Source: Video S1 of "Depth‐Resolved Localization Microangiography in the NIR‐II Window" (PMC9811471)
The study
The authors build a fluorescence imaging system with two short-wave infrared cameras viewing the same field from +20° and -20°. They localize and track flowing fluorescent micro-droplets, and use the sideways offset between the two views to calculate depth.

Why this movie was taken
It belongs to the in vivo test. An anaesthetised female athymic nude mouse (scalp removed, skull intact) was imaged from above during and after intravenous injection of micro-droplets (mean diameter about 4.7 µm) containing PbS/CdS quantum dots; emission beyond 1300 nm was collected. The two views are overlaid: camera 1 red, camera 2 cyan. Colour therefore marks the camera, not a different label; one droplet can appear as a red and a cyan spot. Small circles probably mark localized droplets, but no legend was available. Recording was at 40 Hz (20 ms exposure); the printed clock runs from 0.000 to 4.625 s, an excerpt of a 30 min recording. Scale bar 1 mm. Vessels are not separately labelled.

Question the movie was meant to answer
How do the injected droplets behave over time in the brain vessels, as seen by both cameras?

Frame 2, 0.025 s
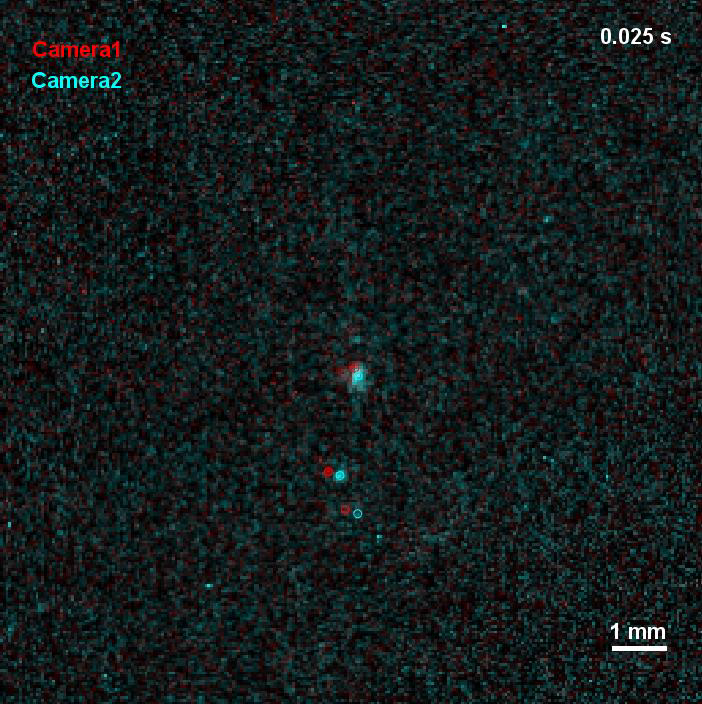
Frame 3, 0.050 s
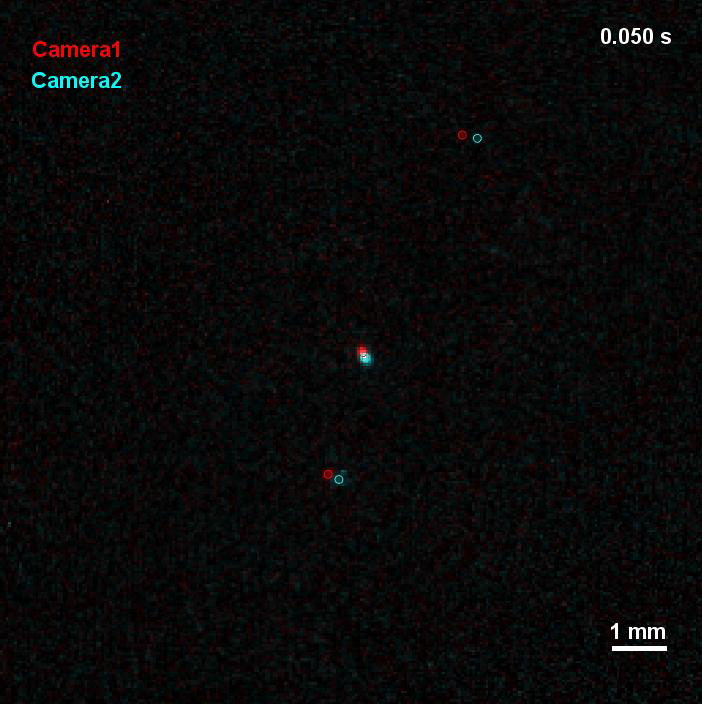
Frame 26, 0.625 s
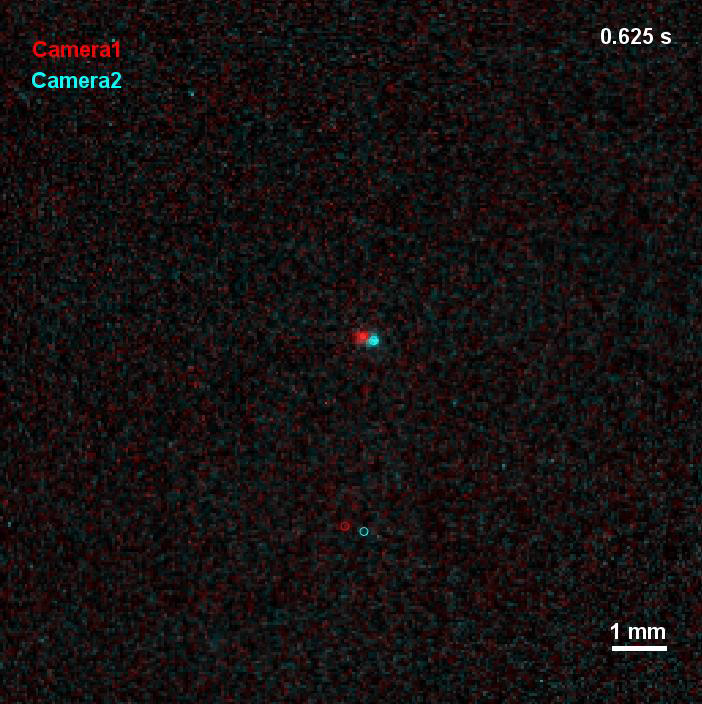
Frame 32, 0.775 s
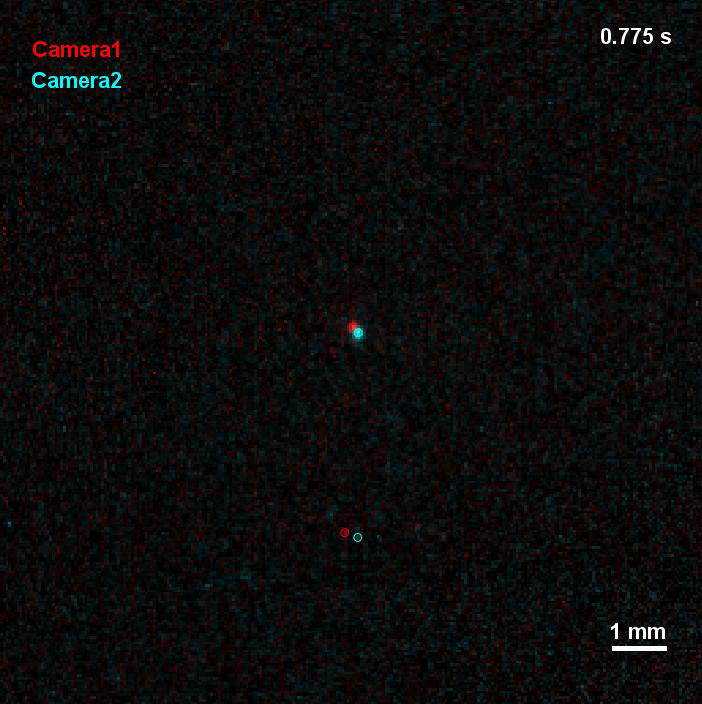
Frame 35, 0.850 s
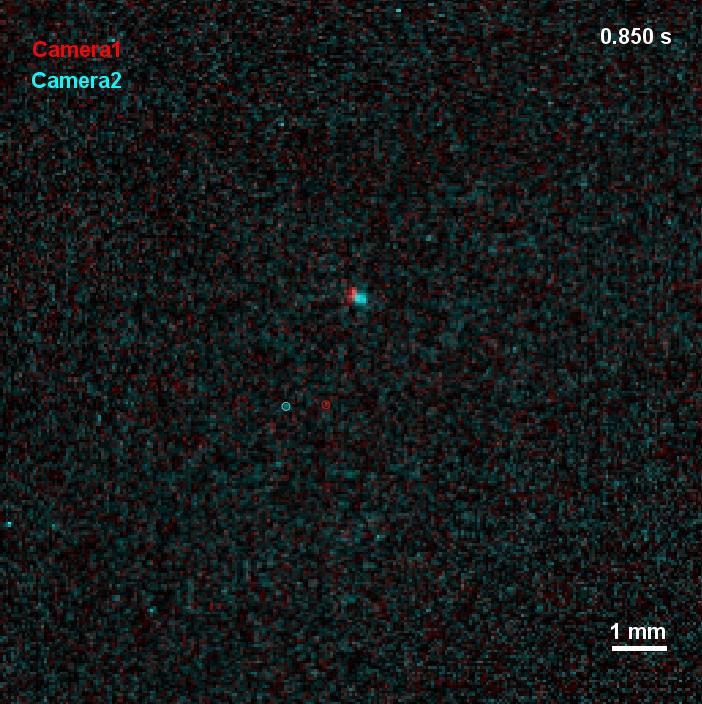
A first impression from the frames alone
One midline segment may reverse its flow over time around a fixed stagnation site. Seen in frames and notes: the first droplet leaves this site in one direction (frames 2-3) and later runs on along the same line (about frames 32-41). The second runs the opposite way through it (about frames 43-56), and the third runs that way too (about frames 95-103). From frame 104 the third moves in the original direction, and later droplets follow that direction at 6-7 mm/s. In the frames available, opposite directions alternate in time and never appear together in this segment. The site also looks special. The third stops there, and the second slows from about 14 to 5-7 mm/s within roughly 0.3 mm of it before speeding up again. The notes assumed steady flow and so favoured two adjacent vessels. An alternative is one connecting vessel, such as an anastomosis or a sinus segment between two outflows, whose flow switches with pressure (inference). The return track lies only about 0.06 mm from the incoming one, close to the localization limit, so it does not prove two vessels.

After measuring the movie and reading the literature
One droplet turns back in midline brain vessel
Fluorescent droplets travel both ways along one stretch of a mouse brain's midline vessel, and one of five that entered from a side branch was followed clearly as it stopped and turned back, but a 4.6-second movie cannot prove whether position or time sets the direction, and side-by-side streams or linked vessels fit somewhat better than flow that switches.

First, what cannot be shown. The deciding test, direction against time over the 30 min recording, is not available, there is no second movie, and no frame shows two droplets in this segment going opposite ways above noise. Flow switching is less likely on this evidence, not disproved.

The reported directions are real. One droplet goes up the image in frames 2-4 and again after frame 31; between these it waits about 0.6 s in the mouth of the right branch at a different stereo disparity. Five droplets enter by that branch. One clearly turns back: it runs down in frames 94-103, stops, and moves slowly up until the end. One carries on down. One probably turns back: faint spots enter the midline at frame 168, lie at the turning place at frames 170-171 and rise by frame 172, above same-frame controls in four of five frames, with 1-2% of displaced control paths scoring as high. One possibly turns back, but its downward leg is not significant. One is lost before the junction. The template used recovers the clear droplet and finds nothing in three empty periods.

I favour direction set by position, at about 0.75. The clear and the probable turn lie within a few pixels of each other 1.7 s apart, and the clear droplet's steady rise for over a second does not fit the rapid switching that the two-frame turn would need. Some measurements go the other way. The significant passages do alternate in time. The clear droplet's return track is 40-80 um beside its downward one, but the first droplet's upward track overlaps the downward tracks at one level, so up and down are not two clean lanes. During the probable turn the clear droplet was above the segment, so its continuing drift is indirect evidence. The probable turn could also be two droplets confused.

What causes the turn is untested. Linked or overlying vessels and two streams in one wide lumen fit equally; stereo depth is too variable to choose. The vessel names rest on matching Figure 3a by eye.

The paper's maps carry depth, not midline direction, and the passages read cite the video only for absence of capillary arrest. The nearest paper opened reports opposed motion within one segment of tumour vessels. What is left as new is one clearly followed turn-back at a midline junction, of low interest until the long recording is mapped.

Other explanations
1. One lumen that switches direction over time (first reader): about 0.15. For: significant detections in the segment do alternate (down f44-53, f94-103, f168-170; up f2-4, f31-38, f104-155, f172-186), and droplet 1's up track overlaps the down tracks. Against: it needs an irregular sequence, up for over a second, down by f168 and up again by f172, with turns at one place.

2. Within the position reading, two linked or overlying vessels against two streams in one wide lumen: not separable, roughly equal. Disparity differs as much between droplets going the same way (about 5 against 2.5 px) as between directions.

3. Mistaken identity: for the probable turn, the droplet seen going up from f171 may have risen from depth, as droplet 1 may have at f2 (blurred then sharpening), and the branch droplet may have been lost. About 0.25 for that droplet; it does not touch droplet 3.

4. Closed eddy: unlikely, because droplet 3 moves 1.45 mm upward from the turn, past the junction.

5. Camera offset, duplicated frames or noise: unlikely for droplets 1-3 (steady vertical offset about 6 px; no identical consecutive frames).

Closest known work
PMC13249855 (opened by keyword) is nearest: labelled red cells in mouse brain travelling in opposite directions within one vessel segment, predominantly in narrow tortuous tumour vessels. Same: opposed passages on a shared path, by localization tracking. Left as new here: one clearly followed droplet turning back beside a branch junction of a midline vessel in a mouse without a reported tumour.
PMC11045747 (opened by keyword): cortex-wide direction maps used to tell arteries from veins; passages read do not describe midline reversal.
PMC9048085 (opened by keyword): 3D ultrasound localization with flow direction; labels the sagittal sinus; no reversal there in passages read.
PMC5861626 (opening only in search, a check, not opened): simulated bridging veins entering the human sagittal sinus.
PMC9811471: source paper, opened.

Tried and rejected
- Kymographs of midline and branch, both cameras: bright passages alternate; faint droplets are missed.
- Midline census: no simultaneous opposed pair. Hits at (357-361,338-344) in f8-29 are leakage from masked droplet 1, and a few single-frame hits (f43, f74, f77, f81, f159) look like noise.
- Down path for the f6-16 droplet: score contaminated by the same leakage; not counted.
- Down-path template: recovers droplet 3 (12.1, above all controls); three empty periods give 2.12, 1.22, 1.34, below their 95th percentiles. The 5.08 for the last droplet includes its bright f180 spot; without it 2.40 against 2.56, not significant.
- Disparity as a depth test: too variable; in a check some peaks for the later droplets are mismatched (for example f185, disparity -6).
- Spectrum of droplet 3's residual: peak at 0.96 Hz over only about two cycles, sensitive to detrending. It neither supports nor excludes breathing-linked flow.
- Not possible here: a direction-time plot from the 30 min recording, ECG or respiration records, Doppler or line scans.

